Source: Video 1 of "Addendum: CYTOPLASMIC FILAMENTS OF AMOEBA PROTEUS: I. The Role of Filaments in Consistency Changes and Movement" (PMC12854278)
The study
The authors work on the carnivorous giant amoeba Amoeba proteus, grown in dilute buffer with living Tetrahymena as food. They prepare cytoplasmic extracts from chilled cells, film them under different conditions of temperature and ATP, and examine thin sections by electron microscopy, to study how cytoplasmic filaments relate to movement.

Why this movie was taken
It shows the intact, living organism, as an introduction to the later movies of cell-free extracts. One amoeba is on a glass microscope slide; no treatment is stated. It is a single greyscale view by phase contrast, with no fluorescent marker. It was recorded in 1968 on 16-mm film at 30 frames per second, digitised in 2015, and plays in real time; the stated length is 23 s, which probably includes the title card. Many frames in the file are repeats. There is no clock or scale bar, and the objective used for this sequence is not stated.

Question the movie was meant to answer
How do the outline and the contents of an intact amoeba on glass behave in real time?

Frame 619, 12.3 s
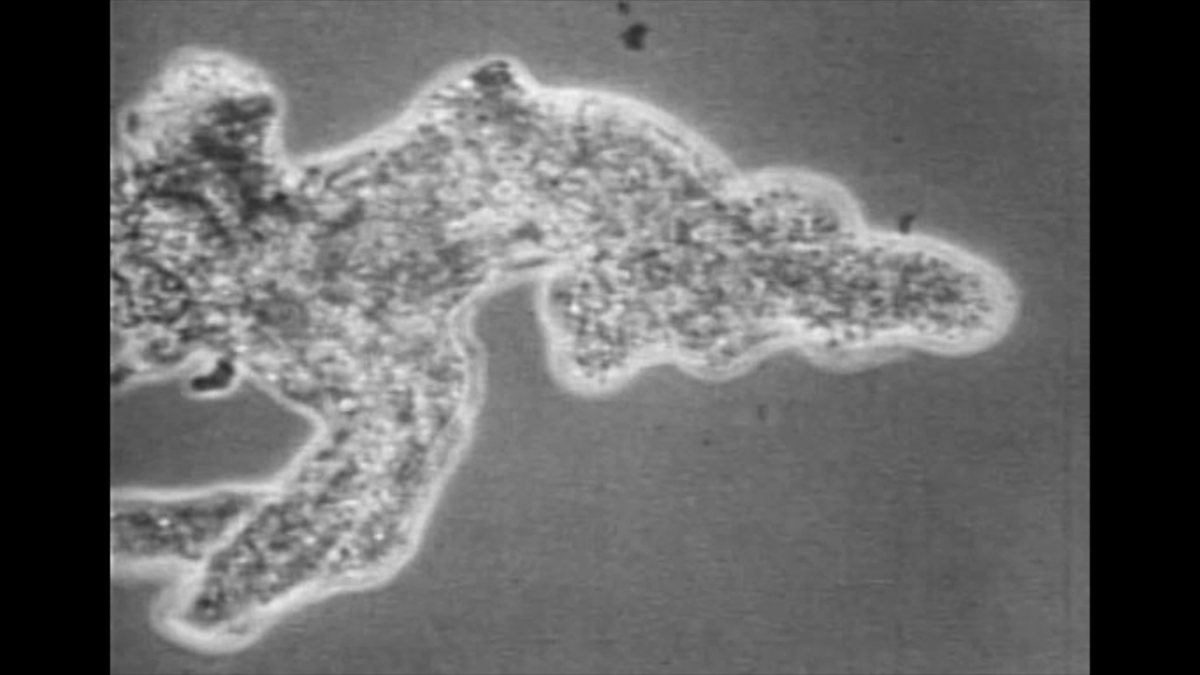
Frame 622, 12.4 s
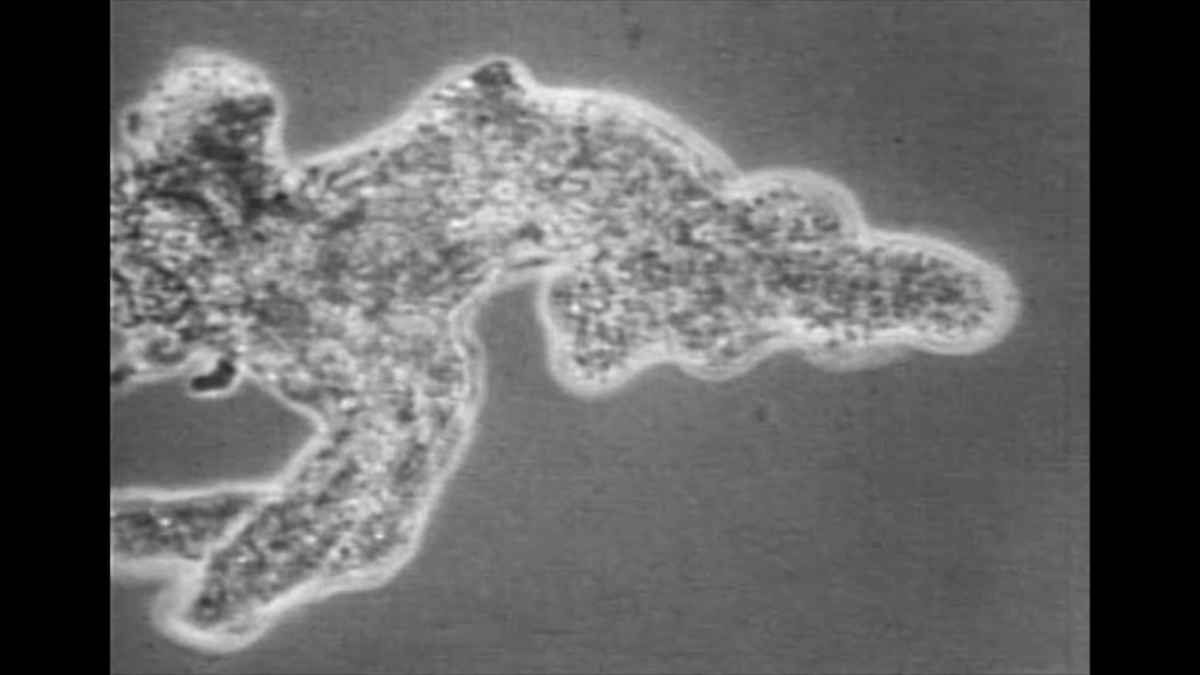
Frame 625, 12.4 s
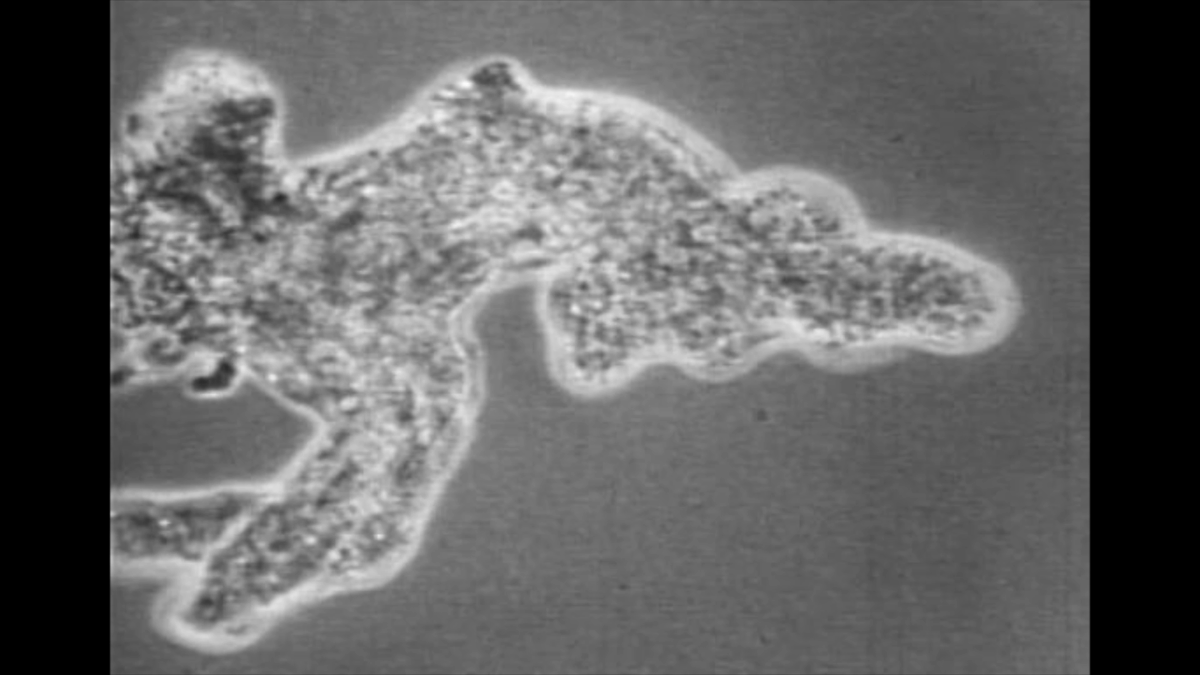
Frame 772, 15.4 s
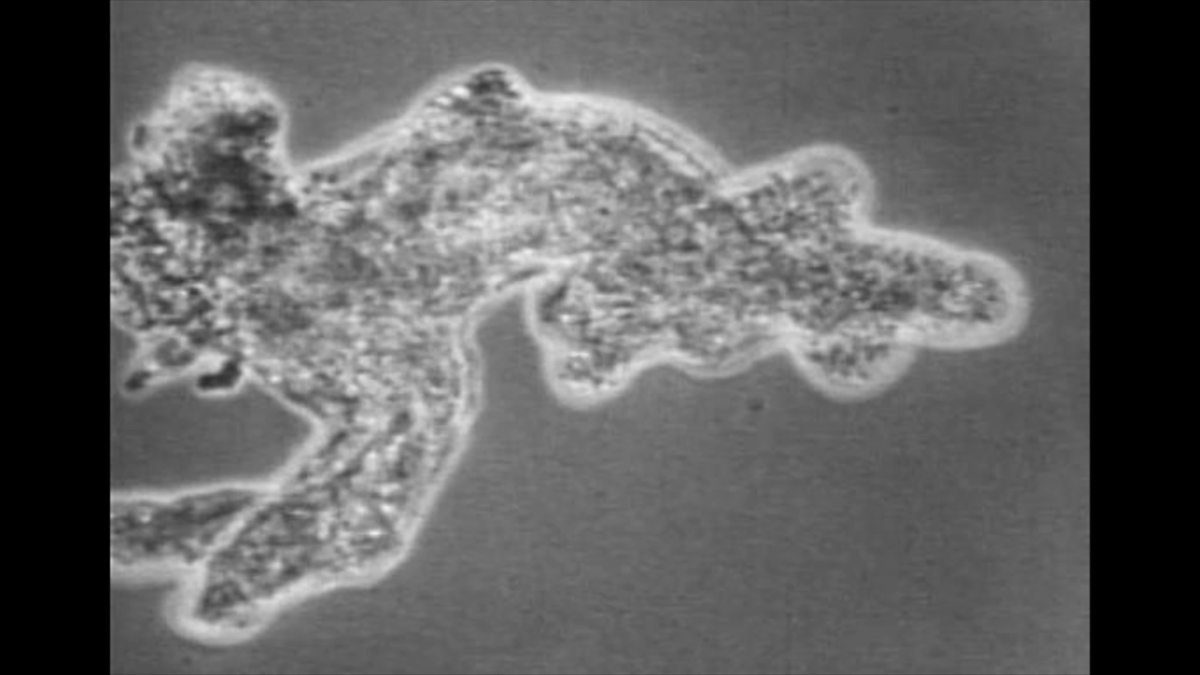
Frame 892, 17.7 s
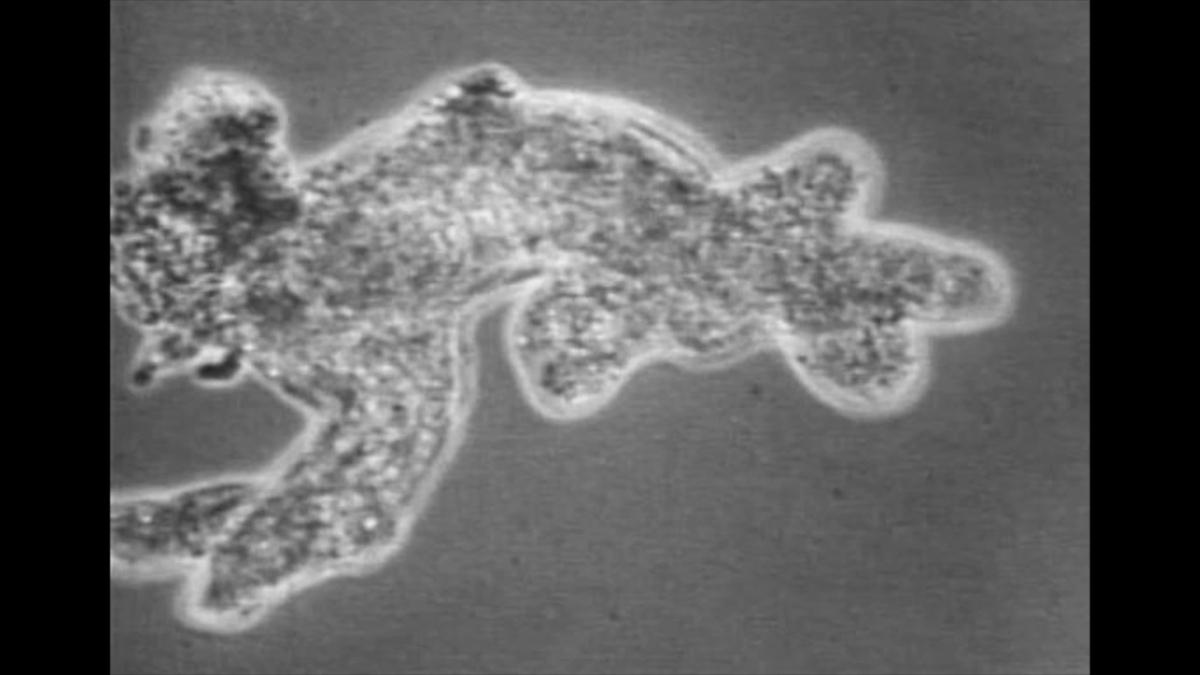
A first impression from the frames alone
The stream into the leading pseudopod fades before the tip stalls, then both flanks swell and the tip becomes a donor. The amoeba replaces its front within about 5 s, and the contents change before the outline does. My earlier estimates put the arm's stream at about 15 µm/s near 12.3 s and a few µm/s before the tip stalls near 14.6 s. The flank lobes bulge during the slowdown, and by 17.7 s granules in the old tip run backward. If the tip had simply met an obstacle, outline and stream should have stopped together. The order suggests that resistance rose inside the arm or tip cortex, or that softened flanks bled off the pressure first. The frames show the order; stiffening or softening is inference.

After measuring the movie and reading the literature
Amoeba's side lobes take over its front's growth
In one crawling amoeba, filmed once, two side lobes sped up one to two seconds before the leading tip slowed, took over its share of the growth, and the tip then stopped and drained backward.

An amoeba with several pseudopods must share one body of flowing cytoplasm among them. The first reader saw the stream into the leading arm fade, the tip stall and both flanks swell, and read the order as contents first, outline second, flanks last. The events are real in this one cell; the order is mostly different. Neither cortex stiffness, pressure, cell height nor a second event could be tested.

Stationary surface texture dominates ordinary velocimetry, so it was removed. Granules behind the tip then moved forward at about 13 µm/s at 10.9 s, 7.5 at 12.5 s and 2 at 14.1 s, and ran backward by 14.5 s. The tip outline slowed sharply at 12.65 s and stopped at about 14.8 s. The two curves fall together: the best lag is 0.1-0.2 s, too small to resolve, and at half speed the tip is not later. Only reversal is ordered, granules turning about 0.4 s before the tip. The reader's own refuting condition is largely met for the slowdown.

The flanks did not wait. Both lobes were present from the start. The upper accelerated at 10.70 s and the lower at 11.35 s, with narrow intervals, one to two seconds before the tip slowed.

Projected area shows a re-division. Between 10.3 and 14.9 s the summed growth of tip and both lobes varied from 345 to 471 µm² per second without a downward trend, while the tip's part fell from 248 to 33. Five ways of drawing the sectors agree. After that the total does fall, to about 320 at 15.3 s and 160 at 16.9 s, and a rear lobe outside the sum was also growing. So the total is roughly steady only during the slowdown, and area is not volume. By 18.5-20.1 s the tip was losing about as much as the lower lobe gained: it had become a donor.

The best account is diversion: side outlets open and starve the leader. Softer flanks are inferred, not seen. The granules' slow decline from about 11 s leaves room for rising resistance in the arm, and overlapping independent pseudopod cycles cannot be excluded by one event. Supply probably falls later, but does not explain the start.

The other three movies show extracts and cannot test this. The source paper's text and both figures do not report it. The nearest opened paper shows contents flowing through a weak boundary into new lobes in an amoeba extract; pressure-driven motion of this species is also published. The 1970 and 1923 papers could not be opened. This is a measured case of familiar behaviour; only its timing and area budget are new.

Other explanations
1. Arm or tip resistance rises first and the excess goes to the flanks (~25%). For: distal granules slow gradually from ~11 s. Against: the upper lobe accelerates ~2 s and the lower ~1.3 s before the tip outline slows. Untested: stiffness.
2. Supply failure from the rear as first cause (~10%). For: trunk x-speed drops after 14 s and total growth falls after 14.9 s, so supply probably does fall later. Against: total growth is not reduced while the tip slows.
3. External obstacle (~5%). For: stream and tip slow together, as the reader said an obstacle would give. Against: nothing visible ahead, and the lobes started earlier.
4. Artefact (~5%). For: static texture, uneven film steps and floating specks exist. Against: outline and area results do not need granule tracking, and hold at three thresholds and five sector cuts.
5. Ordinary independent pseudopod cycles that happen to overlap, with no causal handover. One event cannot exclude this (part of the remaining probability).
6. The reader's order, contents clearly before outline: not supported for slowing. The ~0.4-s reversal lead could be simple kinematics of granules turning at the neck.

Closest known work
Nearest opened: PMC3734023 (opened, passages): in an amoeba-derived contractile extract, contents pushed by boundary contraction flow through a broken, weak boundary into a new pseudopod-like structure, with the area of each structure plotted. Same: pressure-driven outflow into a new lobe. Differs: extract, not an intact cell; no tip-to-flank timing in the passages read.
PMC9986612 (opened, passages): pressure-driven locomotion of intact A. proteus; membrane dynamics, no replacement of the front in the passages read.
PMC7725310 (opened, passages): ~4000 pseudopods, A. proteus not among the species; an extending pseudopod strongly inhibits a second start, and stopping depends on its own size, not on others. This event looks different, but is one case.
PMC12088397 (opened, passages): model in which pseudopods compete for a finite actin pool.
PMC6478327 (abstract only): endoplasm flow model in Physarum.
PMC1085372 (Mast 1923): tried, not available. That new pseudopods replace and drain old ones in A. proteus is established knowledge.
Left as new: only the timing and area budget of one such replacement in an intact cell.

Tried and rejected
Plain velocimetry without static-texture removal (biased low). Drift box on the frame edge. Stage-drift correction from specks, which move independently. Velocimetry at 0.2-s and longer lags is weaker, and at 0.4 s decorrelated. Kymographs, not used for numbers. Lags for trunk and proximal arm, unstable. My first claim of a flat 387-441 µm²/s total until 15.6 s, replaced after unsmoothed refitting.

